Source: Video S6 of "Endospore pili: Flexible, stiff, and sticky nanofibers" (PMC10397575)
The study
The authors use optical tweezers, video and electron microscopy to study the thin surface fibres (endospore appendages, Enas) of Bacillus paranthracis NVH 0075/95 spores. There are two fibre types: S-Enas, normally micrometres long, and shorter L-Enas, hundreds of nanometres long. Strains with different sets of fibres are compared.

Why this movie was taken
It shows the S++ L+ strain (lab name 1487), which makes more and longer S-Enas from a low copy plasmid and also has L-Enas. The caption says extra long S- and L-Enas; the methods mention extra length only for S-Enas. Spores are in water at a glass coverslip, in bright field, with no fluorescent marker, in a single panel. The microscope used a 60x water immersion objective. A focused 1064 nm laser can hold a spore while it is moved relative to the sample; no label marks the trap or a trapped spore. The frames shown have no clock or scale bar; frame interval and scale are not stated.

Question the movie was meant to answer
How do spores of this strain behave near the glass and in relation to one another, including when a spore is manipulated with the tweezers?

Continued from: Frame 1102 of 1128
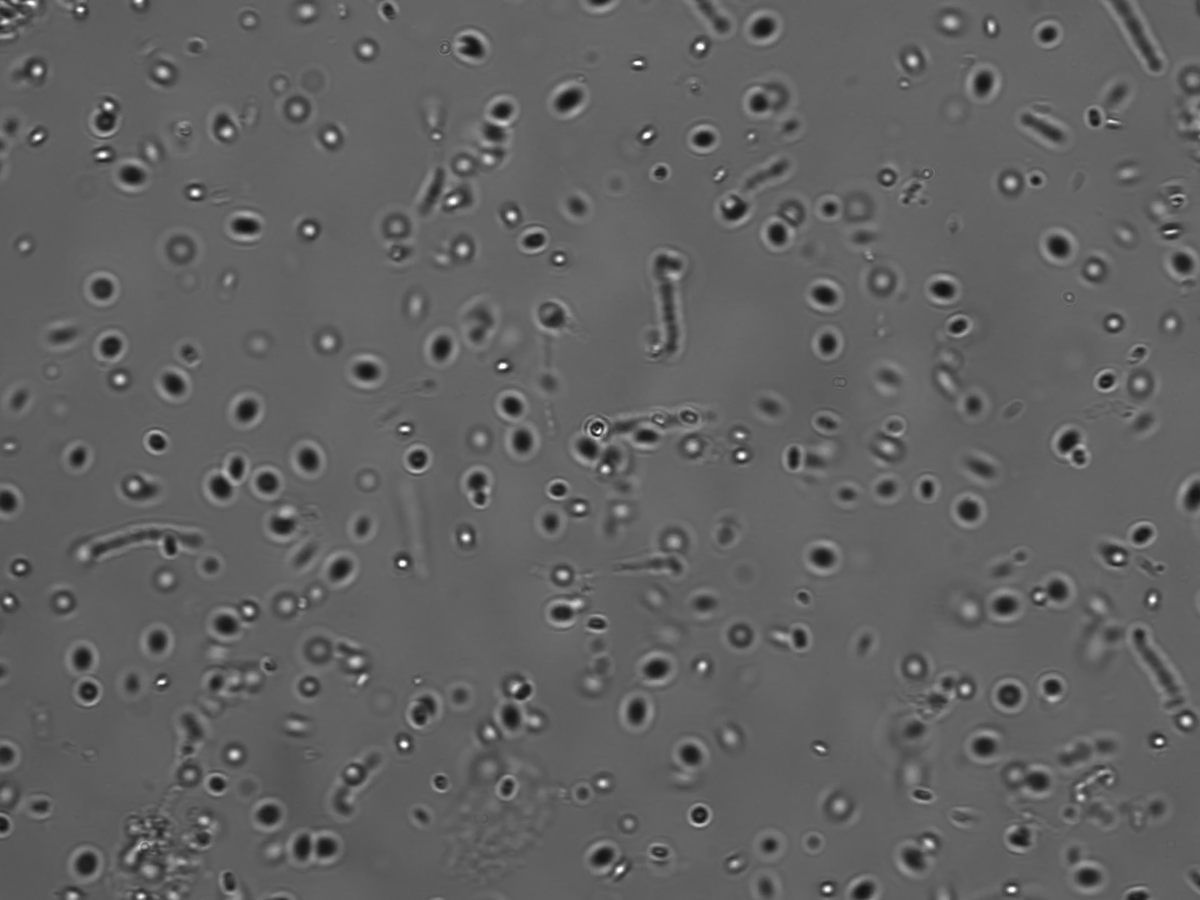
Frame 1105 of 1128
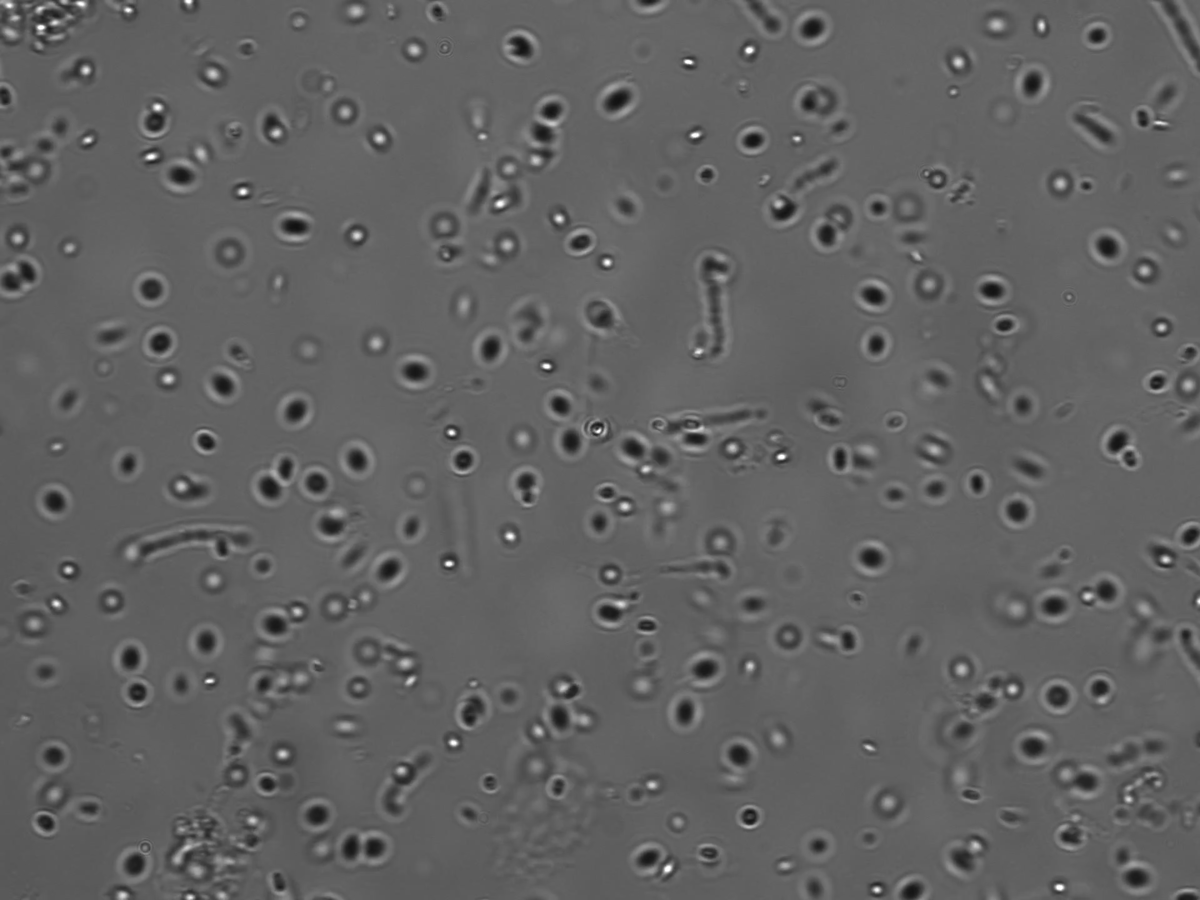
The held spore has lost the rod but keeps its spore companions, so the rod's grip was the weaker attachment. The rod, already clear of the trap and in line with the drag, moves off at free-spore speed by almost the first companion's gap. Either the laser released its end or an Ena contact slipped or broke. Dark spores beside the trap were passing at the same time and could have jostled it.

The two inner companions and two distant bodies hold their places, consistent with S-Ena tethers that bear this load. As the rod leaves, the inner pair shifts slightly back toward the drift axis, so the rod had probably been pushing them, directly or through the water.

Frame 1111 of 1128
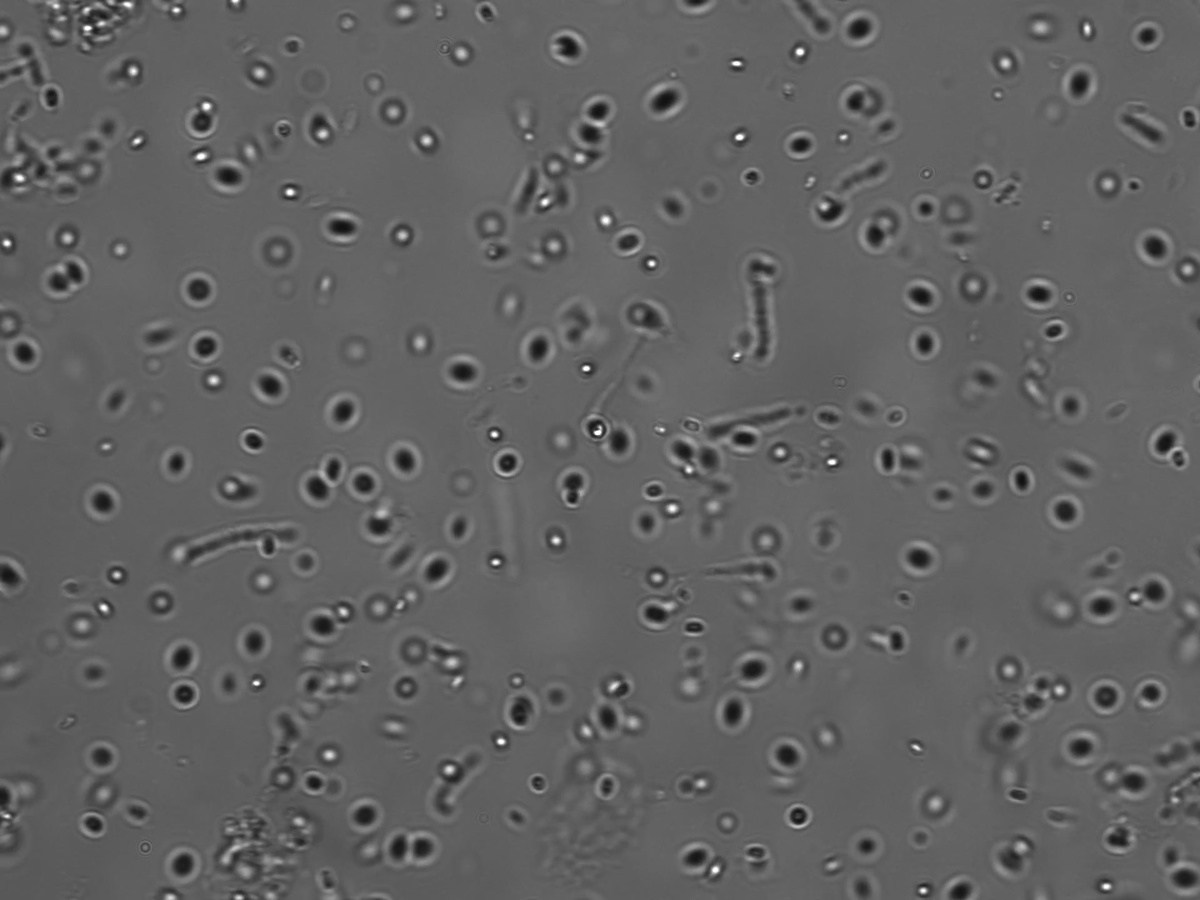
The laser pulls in a passing spore, and a faint strand catches at the trap. Two dark spores approach with the drift; by about frame 1109 the upper one has moved sideways onto the held spore and is still there at the end, while the lower one passes on at free-spore speed. The sudden sideways step fits optical attraction better than an Ena link, though an Ena contact could help retain it.

The strand had been drifting in beneath a dark, tailed body. Its free lower end reaches the trap at about frame 1107 and stays there while the far end swings downstream, so it pivots at the trap. The tailed body still keeps up with the free spores, so the strand is not restraining it. The strand is too thick for a single Ena; a bundle or a filamentous cell remnant is possible.

The inner and distant companions stay in place, so the capture did not break their tethers. The first becomes a small bright point, probably by tilting on a flexible link.

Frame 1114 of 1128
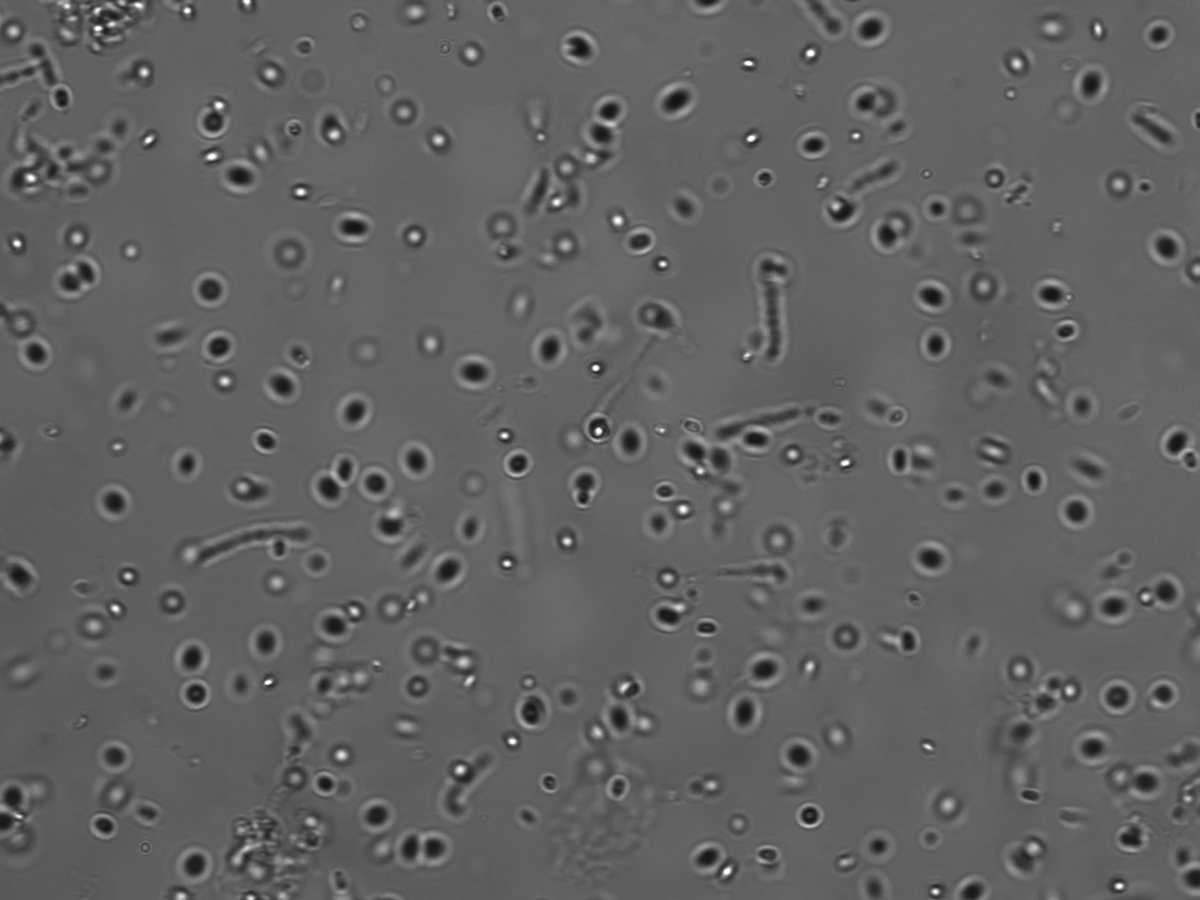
The captured spore is still in the trap with the held one, and the tethered string holds. Free spores advance by only about half a spore length in this short stretch. The trapped pair keeps its place, and its bright spots merge into one within a compact ringed outline, probably because the elongated spores are reorienting along the laser axis. The dark spore that escaped capture continues at free-spore speed.

Both inner companions and both distant ones scarcely move, as taut S-Ena links would allow; the first remains a small bright point.

The strand keeps its trap end fixed and pivots a few degrees as its tailed body goes with the drift. Because this motion is mostly sideways to the strand, its length hardly changes, so the body's keeping up with free spores does not show that the strand is slack or unattached.

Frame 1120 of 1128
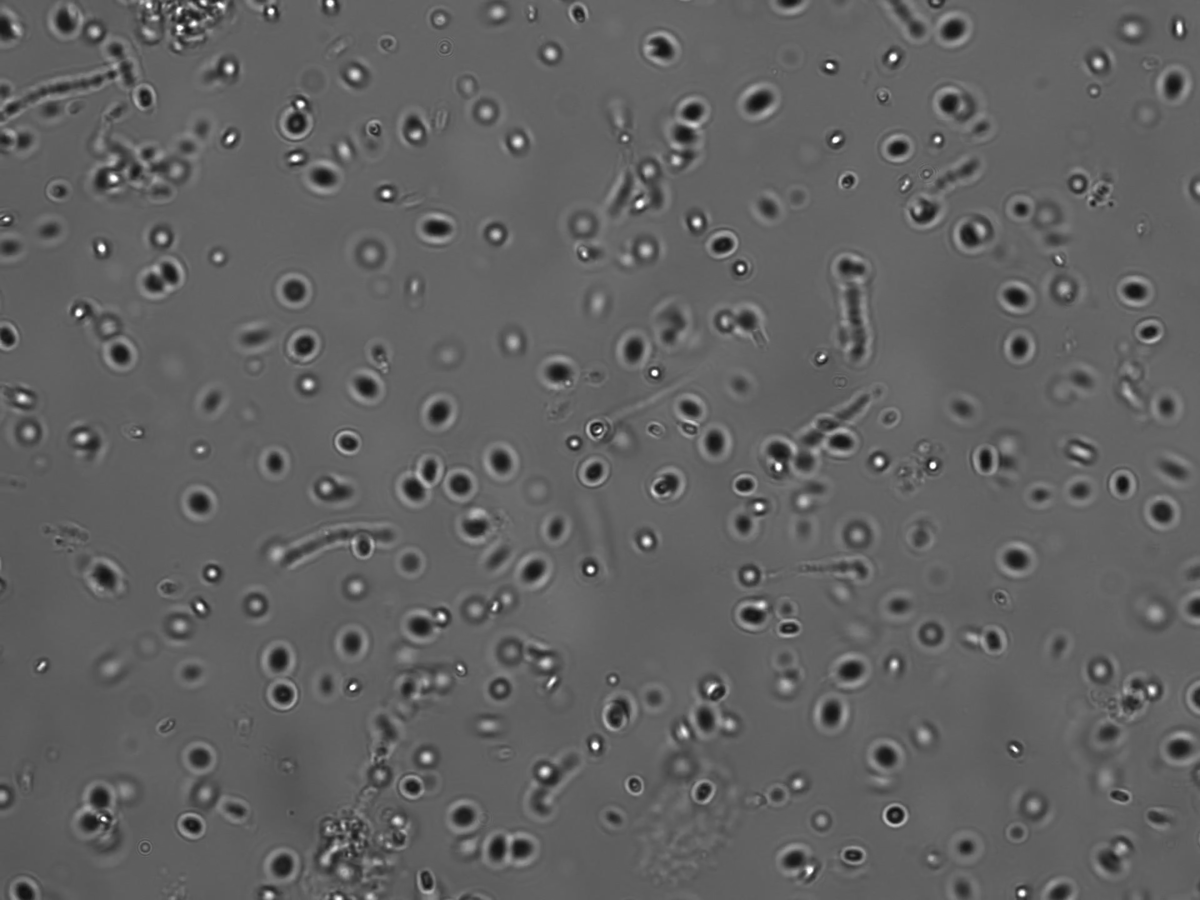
The trap loses the spore it had just taken in, showing that laser capture alone can be brief. By about frame 1115 the dark spore has left the held one on its downstream side, and it then moves on at free-spore speed without joining the string. The drift is fast at first, then slower, and free spores cover nearly three spore lengths.

The strand anchored at the trap and the tailed body also part company, so they were not firmly joined, or their link slipped under drag. The strand swings downstream about its trapped end at roughly constant length, while the body keeps pace with the flow. That fits a fairly stiff strand pivoting on a flexible or optically held end, perhaps a cell remnant.

Both inner companions stay downstream of the trap, and the farther distant body also holds. A drifting rod turns as it crosses the nearer distant body's position, so contact with that body or its tether is possible, but the overlap hides both. A small bright body near the trap lags the free spores, through weak Ena contacts or slower local flow.

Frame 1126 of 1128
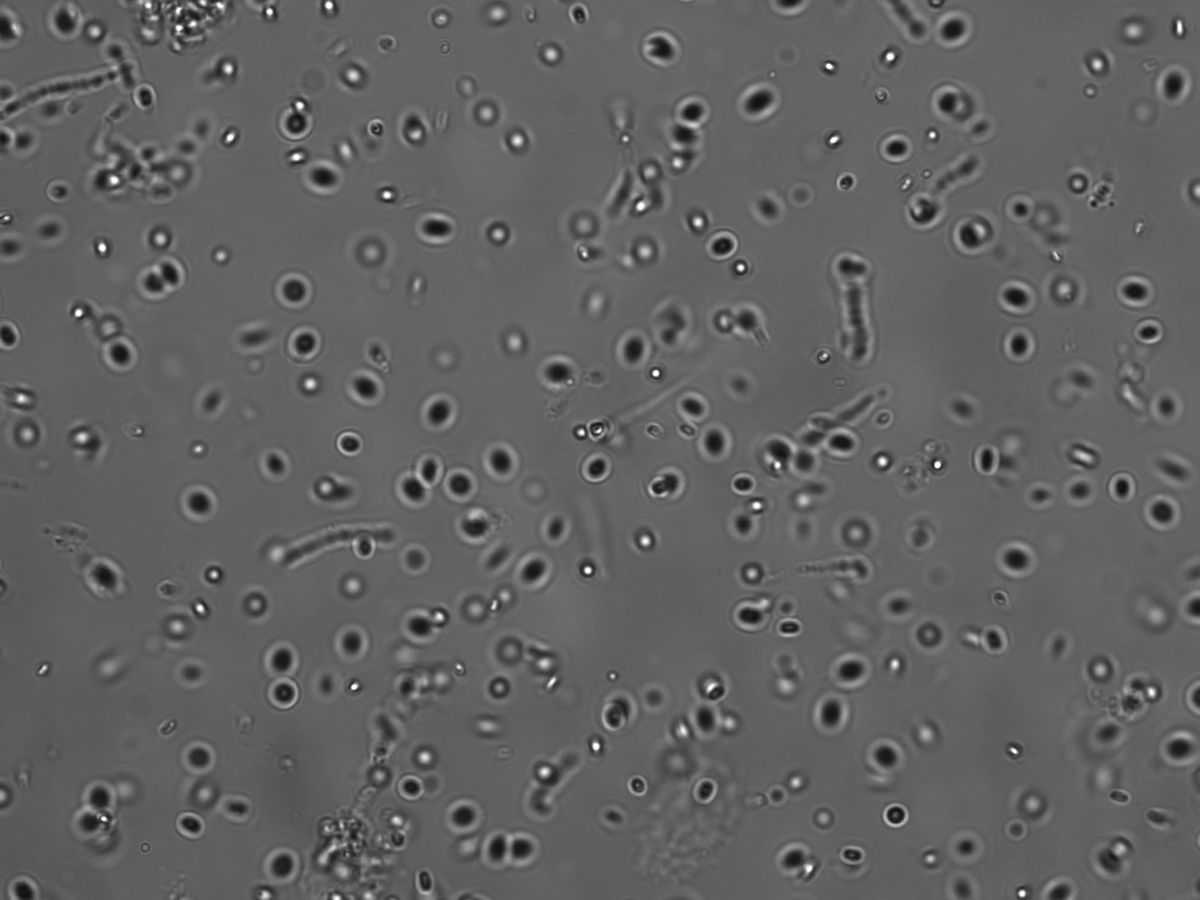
The string relaxes as the sample comes to rest, while the trap draws in another body. After the last of the drift, free spores only jiggle by a small fraction of a spore length, as expected from Brownian motion. Without drag, the tethered bodies move back toward the held spore: the farther distant one returns by about half a spore length, roughly five percent of its distance, and the inner pair shifts a little the same way. The links were therefore under tension and have some give, from bending, straightening or stretch of S-Enas or flexible contacts; the movie cannot separate these.

Meanwhile, a small, bright-centred body on the upstream side of the held spore moves toward it, closing from about a spore length to near contact. With little flow to push it, laser attraction is the simplest explanation. An Ena drawing it in or chance diffusion are alternatives, and stable capture is not yet shown.

The strand stops swinging and keeps its angle, confirming that drag was turning it. Many other spores and clumps keep their spacing, which in still water says little about Ena attachment.

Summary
Dormant spores have no motility of their own; free ones moved with the sample and jittered when it paused. A small ringed spore was already held by the laser in frame 1. By about frame 45, three passing bodies had stopped downstream at about three, six and nine spore lengths, and they swung round the trap as drag turned (frames 217–408). The nearest was kept until about frame 665, while another body joined the string (by about 490). The string then left as a pair of dark spores hit the trap under fast drag.

A second companion was held from about frame 680 to 943 and lost when bodies collided with it and with the trap. Spores crowding the trap were then drawn out into a new string of five (by about 1007). Its third member left at about 1037, yet the two beyond it stayed. A rod was held by one end and lost (about 1077–1101). Free spores entered the trap at about 737 and 1109 but soon left. When drift stopped, the string shortened.

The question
Largely answered for manipulation. Neighbours follow a held spore across gaps of several spore lengths, pivot round it and are sometimes lost (217–408, 680–943, 1007–1127). The nearest gap was about 10–20 percent longer under drag than at rest, so the links are taut but have some give. Extra-long S-Enas are the best explanation: no fibre is visible, but spores held in the paper's movies of strains without S-Enas show no companions held at a distance in comparable windows, although those samples are much more crowded and move more slowly. This agrees with other work assigning longer-range contact to S-Enas and close contact to L-Enas (PMC12628813).

Near the glass, two populations appear when the stage stops. Of 462 dark bodies tracked in five pauses, about 16 percent showed no jitter, from none to about 40 percent by field, and are probably stuck; the rest moved freely. What sticks them, L-Enas or otherwise, is not shown.

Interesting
1. *Selective capture.* Most spores pass the trap without attaching, and spores taken in by the laser (737–779, 1109–1115) left without joining the string. Tip contacts may be infrequent, or fibre number may vary between spores. The selectivity is clear; the cause is a guess. Controlled approaches of spore pairs, followed by electron microscopy, would test it.

2. *How the string is wired.* The third of five bodies left near frame 1037 while those beyond it stayed, so the string was not a simple series through that spore. Tangled or separate long fibres would explain this. I am fairly confident of the observation, less of the wiring. Labelled fibres and pulling on one member at a time would show it.

3. *Loss by collision.* Both large losses (about 665 and 943) came as other bodies hit the trap, so they do not measure how much drag a link bears, and the held spore itself may have been exchanged. Calibrated force ramps in dilute samples would separate slipping, breakage and exchange. A rod and a thick strand also pivoted at the trap, but the laser could hold both, so Ena binding to cell remains is untested; spores without Enas would be the control.

